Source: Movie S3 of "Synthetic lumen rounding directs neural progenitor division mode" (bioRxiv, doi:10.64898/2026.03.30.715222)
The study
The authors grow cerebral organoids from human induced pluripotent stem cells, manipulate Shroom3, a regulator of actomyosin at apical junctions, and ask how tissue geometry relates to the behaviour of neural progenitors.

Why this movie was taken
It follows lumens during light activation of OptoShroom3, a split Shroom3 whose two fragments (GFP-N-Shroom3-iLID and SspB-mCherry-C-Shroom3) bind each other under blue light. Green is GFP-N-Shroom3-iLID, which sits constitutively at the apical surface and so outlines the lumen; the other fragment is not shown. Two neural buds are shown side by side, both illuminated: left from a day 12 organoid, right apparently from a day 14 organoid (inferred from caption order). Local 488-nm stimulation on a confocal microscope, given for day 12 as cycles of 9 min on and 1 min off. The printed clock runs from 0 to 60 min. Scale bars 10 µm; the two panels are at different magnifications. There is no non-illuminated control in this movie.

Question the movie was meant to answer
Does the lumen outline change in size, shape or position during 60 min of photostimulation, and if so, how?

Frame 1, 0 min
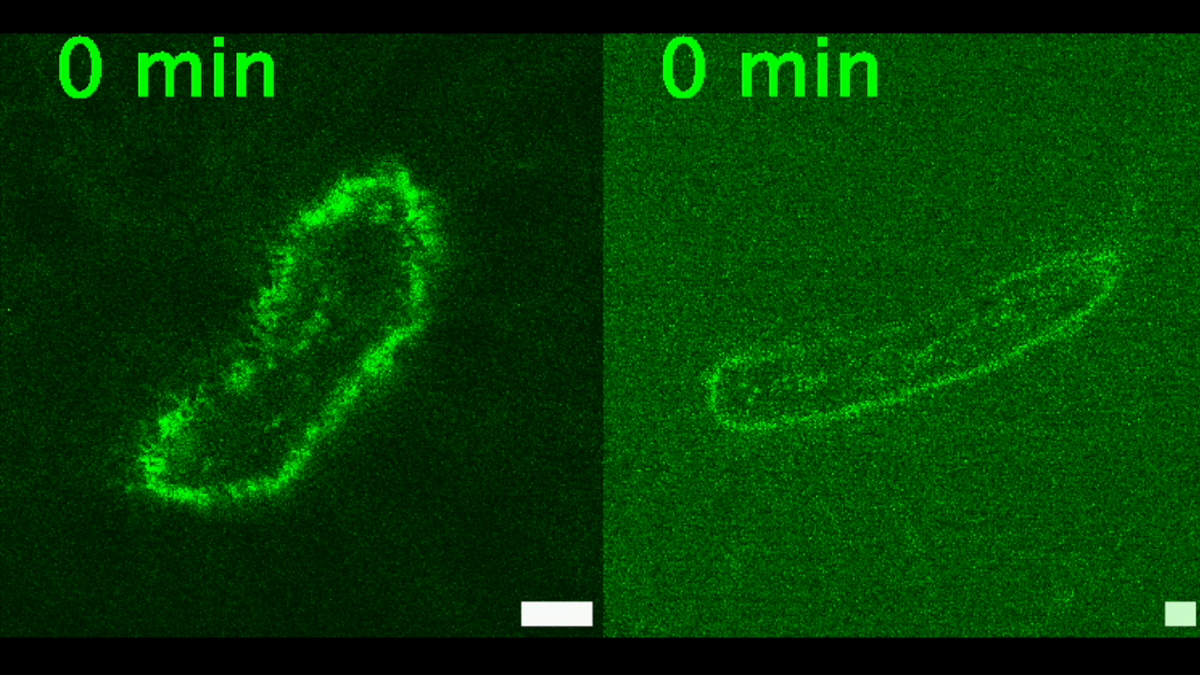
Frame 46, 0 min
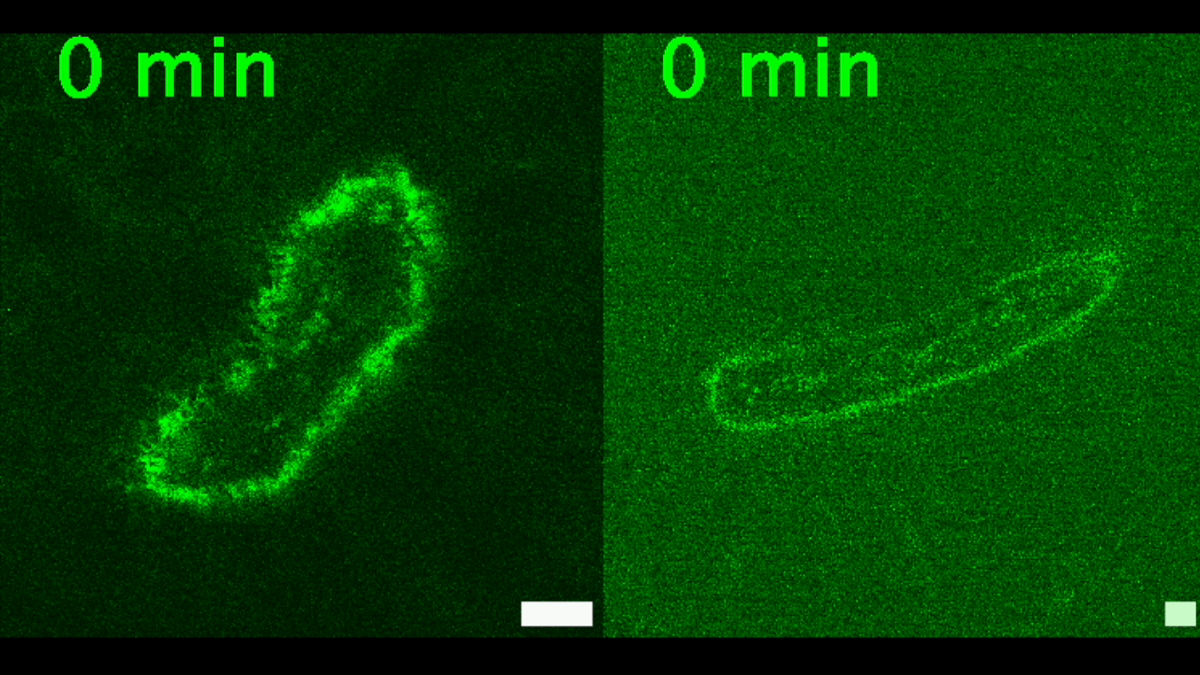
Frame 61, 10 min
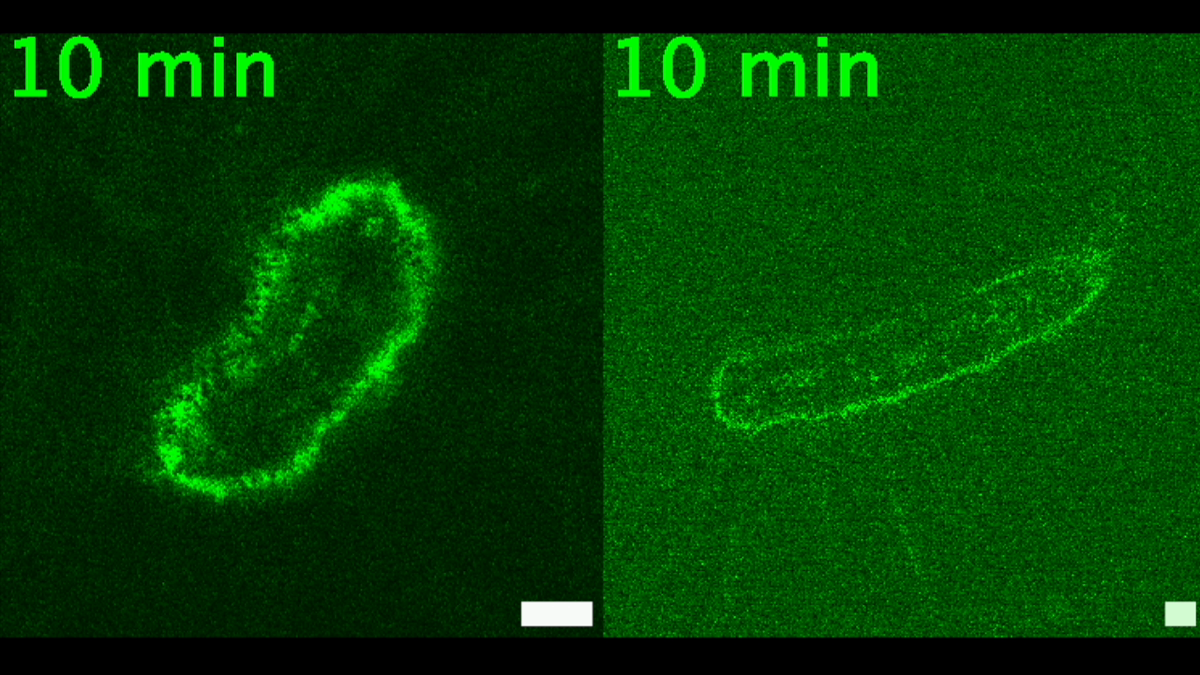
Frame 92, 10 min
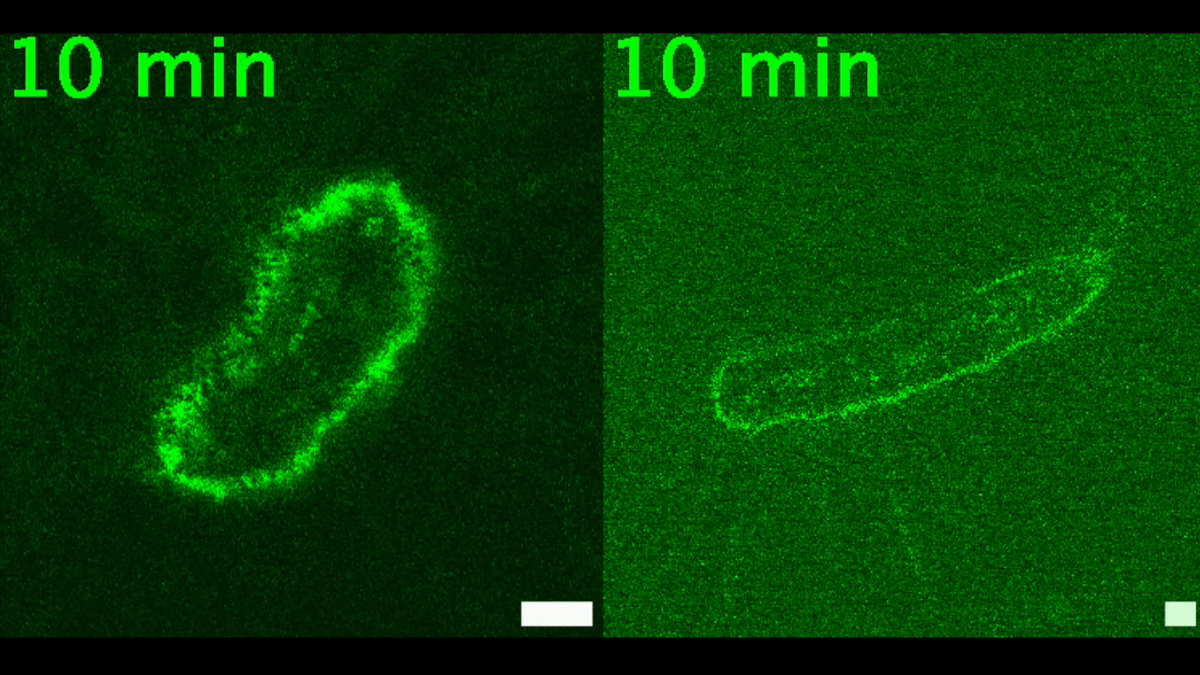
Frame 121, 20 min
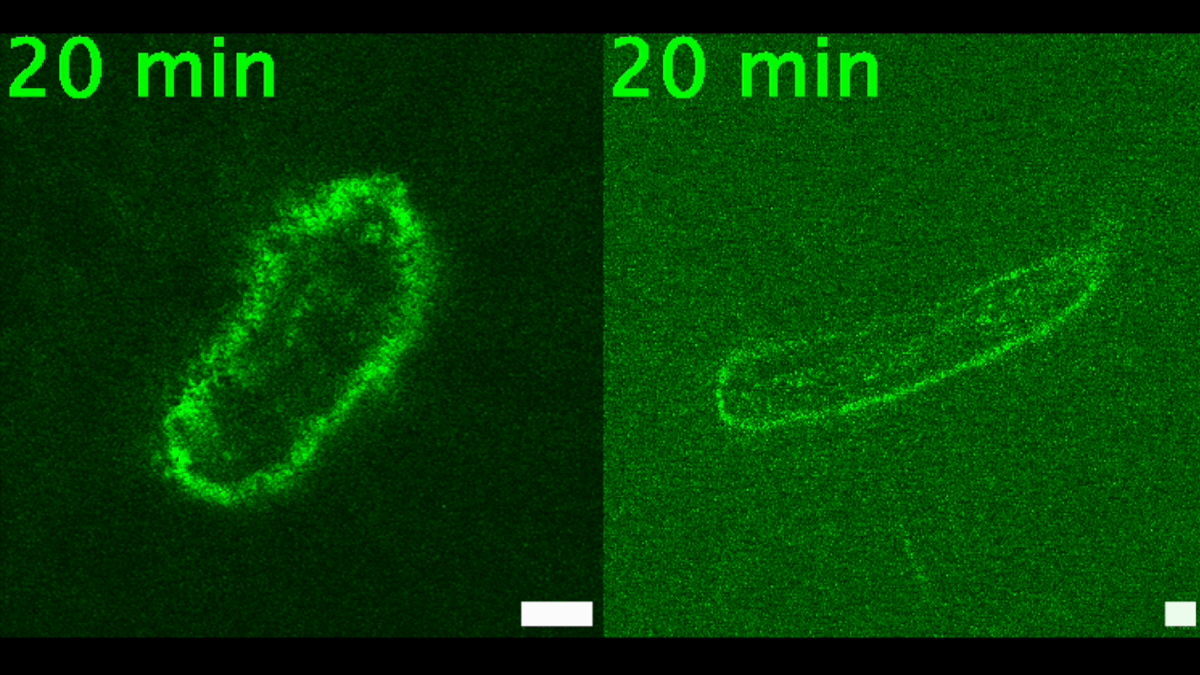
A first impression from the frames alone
The day 12 cavity becomes rounder at nearly constant sectioned area, mostly in the first 10 min. Seen: both ends draw inward between 0 and 10 min while the waist fills out on the patchy side. The lumen goes from about 59 to 54 µm, then only slowly to about 51 µm, at nearly the same sectioned area. A rounder outline at the same area has a shorter apical perimeter, so the lining contracts without emptying the cavity. Inference: raised apical tension around trapped fluid behaves like surface tension and removes the elongated, waisted shape first. The front-loaded course fits a fast switch-on of tension. The movie has no unlit control, so settling or a focus shift after mounting could also give a large first step.

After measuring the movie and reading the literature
Lit organoid cavity shortens and rounds quickly
In one brain-organoid cavity lit to switch on a contraction protein, the outline became shorter and rounder, mostly in the first recorded ten minutes, but the paper's own stills of that cavity start out longer and lose area, so the claim that it kept its area is not secure.

Two things the claim needs could not be tested: there is no dark baseline and no three-dimensional volume. One thing came out against it: constant-area rounding is seen in 1 of 2 lit lumens, and not in the paper's stills of that same lumen.

The day 12 lumen is a waisted, elongated cavity lined by GFP-N-Shroom3. Only seven distinct images exist, ten minutes apart. Between the first two, both ends draw in and the waist fills. The outer outline shortens from 60.3 to 55.0 µm, then slowly to 51.9; circularity jumps from 0.64 to 0.75 and then barely moves; perimeter falls 7%, then about 2% more; area is 1125, 1133 and finally 1113 µm². A mid-band outline loses 6% of its area by the end, and registration 8-9%. Registration confirms the first step: 0.914 along and 1.061 across the long axis. Taken separately, the smooth and patchy walls both shorten by 8-9% in that step, but only the patchy wall moves outward. So the shortening is robust, while the apparent conservation of area depends on the obliquely cut wall, where focus matters most (inference).

Fig. 3D shows a different, longer '0 min' image of this lumen: 61.7 µm and 970 µm² against 56.4 µm and 854 µm² for frame 1, traced the same way. The figure pair loses 20% of its area and the authors' tubulin outline 42%. Either the movie clock starts after shortening had begun or the planes differ; I cannot tell which.

The day 14 lumen shortens with a decelerating course but narrows by registration; its outline circularity rises slightly, on a faint wall.

Light is the likely cause. In Fig. 3E perimeter falls in 7 of 7 lit lumens and not significantly in 7 unlit ones, and the unlit example in fig. S5A is unchanged. In movies S2 and S4 two unlit buds changed by 0.5-1.5% in the first interval; a chronically constricted bud changed by 3% and a previously lit bud by 4%, and later steps scatter up to 7%, so this is a rough null.

The paper reports the rounding and a mean 13% perimeter drop, and for chronic Shroom3 less surface at unchanged volume. The same tool shortened optic vesicle lumens by 9% in about an hour (PMC9474505). What remains unreported is the intermediate time course, resting on one lumen and one interval. Surface tension around trapped fluid stays an inference. Z-stacks with a red-only baseline would settle it.

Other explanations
1. Focus or plane shift. About 50% that it contributes to apparent area constancy; about 12% that it is the main cause of the shortening. For: patchy wall cut obliquely, with microtubules end-on beside it; inner patches change between 0 and 10 min; widening sits on that wall; Fig. 3D and the movie differ at the same printed time; Fig. 3D overlay shows a raw displacement absent from the movie, and a 2-px black edge fits alignment (inference). Against: the smooth wall shortens equally, landmarks match (r 0.94-0.96), brightness is steady.
2. Settling after mounting (about 15%). For: no unlit GFP baseline. Against: Fig. 3E and S5A controls; S2 and S4 unlit buds move 0.5-1.5% in interval 1, although neither movie is timed from mounting and S4 starts after about 1 h of stimulation.
3. Fluid loss or exchange with a connected space, so volume falls (about 45% as part of the change). For: area losses in Fig. 3D, S5A, registration and day 14; lumen reduction in PMC9474505. Against: outer outline nearly flat; chronic Shroom3 ON leaves volume unchanged.
4. Segmentation or bleaching as the source of the first step (under 5%): outlines, hand tracing and registration agree; intensity steady.

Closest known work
PMC9474505 (opened, passages) is nearest: OptoShroom3 in mouse optic vesicle organoids; longest lumen diameter falls 9 ± 5.8% after about 1 h (27 stimulated, 17 not), and apical area starts to fall about 1 min after light. Same: tool, fast onset, lumen shortening within an hour. Differs: mouse optic vesicle; described as lumen shrinkage with epithelial thickening, not rounding at constant area. PMC11999871 (not opened; abstract only): lumen volume and cytoskeletal tension in intestinal organoid shape, general mechanics. The source preprint already reports rounding with reduced perimeter. Left as new: only the intermediate 10-min course of one lumen, with an uncertain zero.

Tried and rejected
Radial path tracing failed at 0 min because the lumen is elongated and waisted. The 0.5 threshold broke the patchy wall at 0 min. First day 14 segmentations were fragmentary; a check is usable for length, weak for area. Fig. 3E has no ON lumen at my 145 µm for Fig. 3D (nearest about 187 µm at the start, about 60 µm below); a finer Fiji trace could explain it, unresolved. In S4 the previously lit bud lengthens after its first step (1.02, 1.07, 1.06), which might be recovery in the dark, but r is only 0.78-0.84 and the first step is 0.957, so I claim nothing from it. My first draft said S2/S4 buds changed at most 3% in the first interval; that overlooked this 4.3% step. Searches for area-conserving rounding by acute apical constriction found no closer paper; they cover titles and abstracts of open literature only.

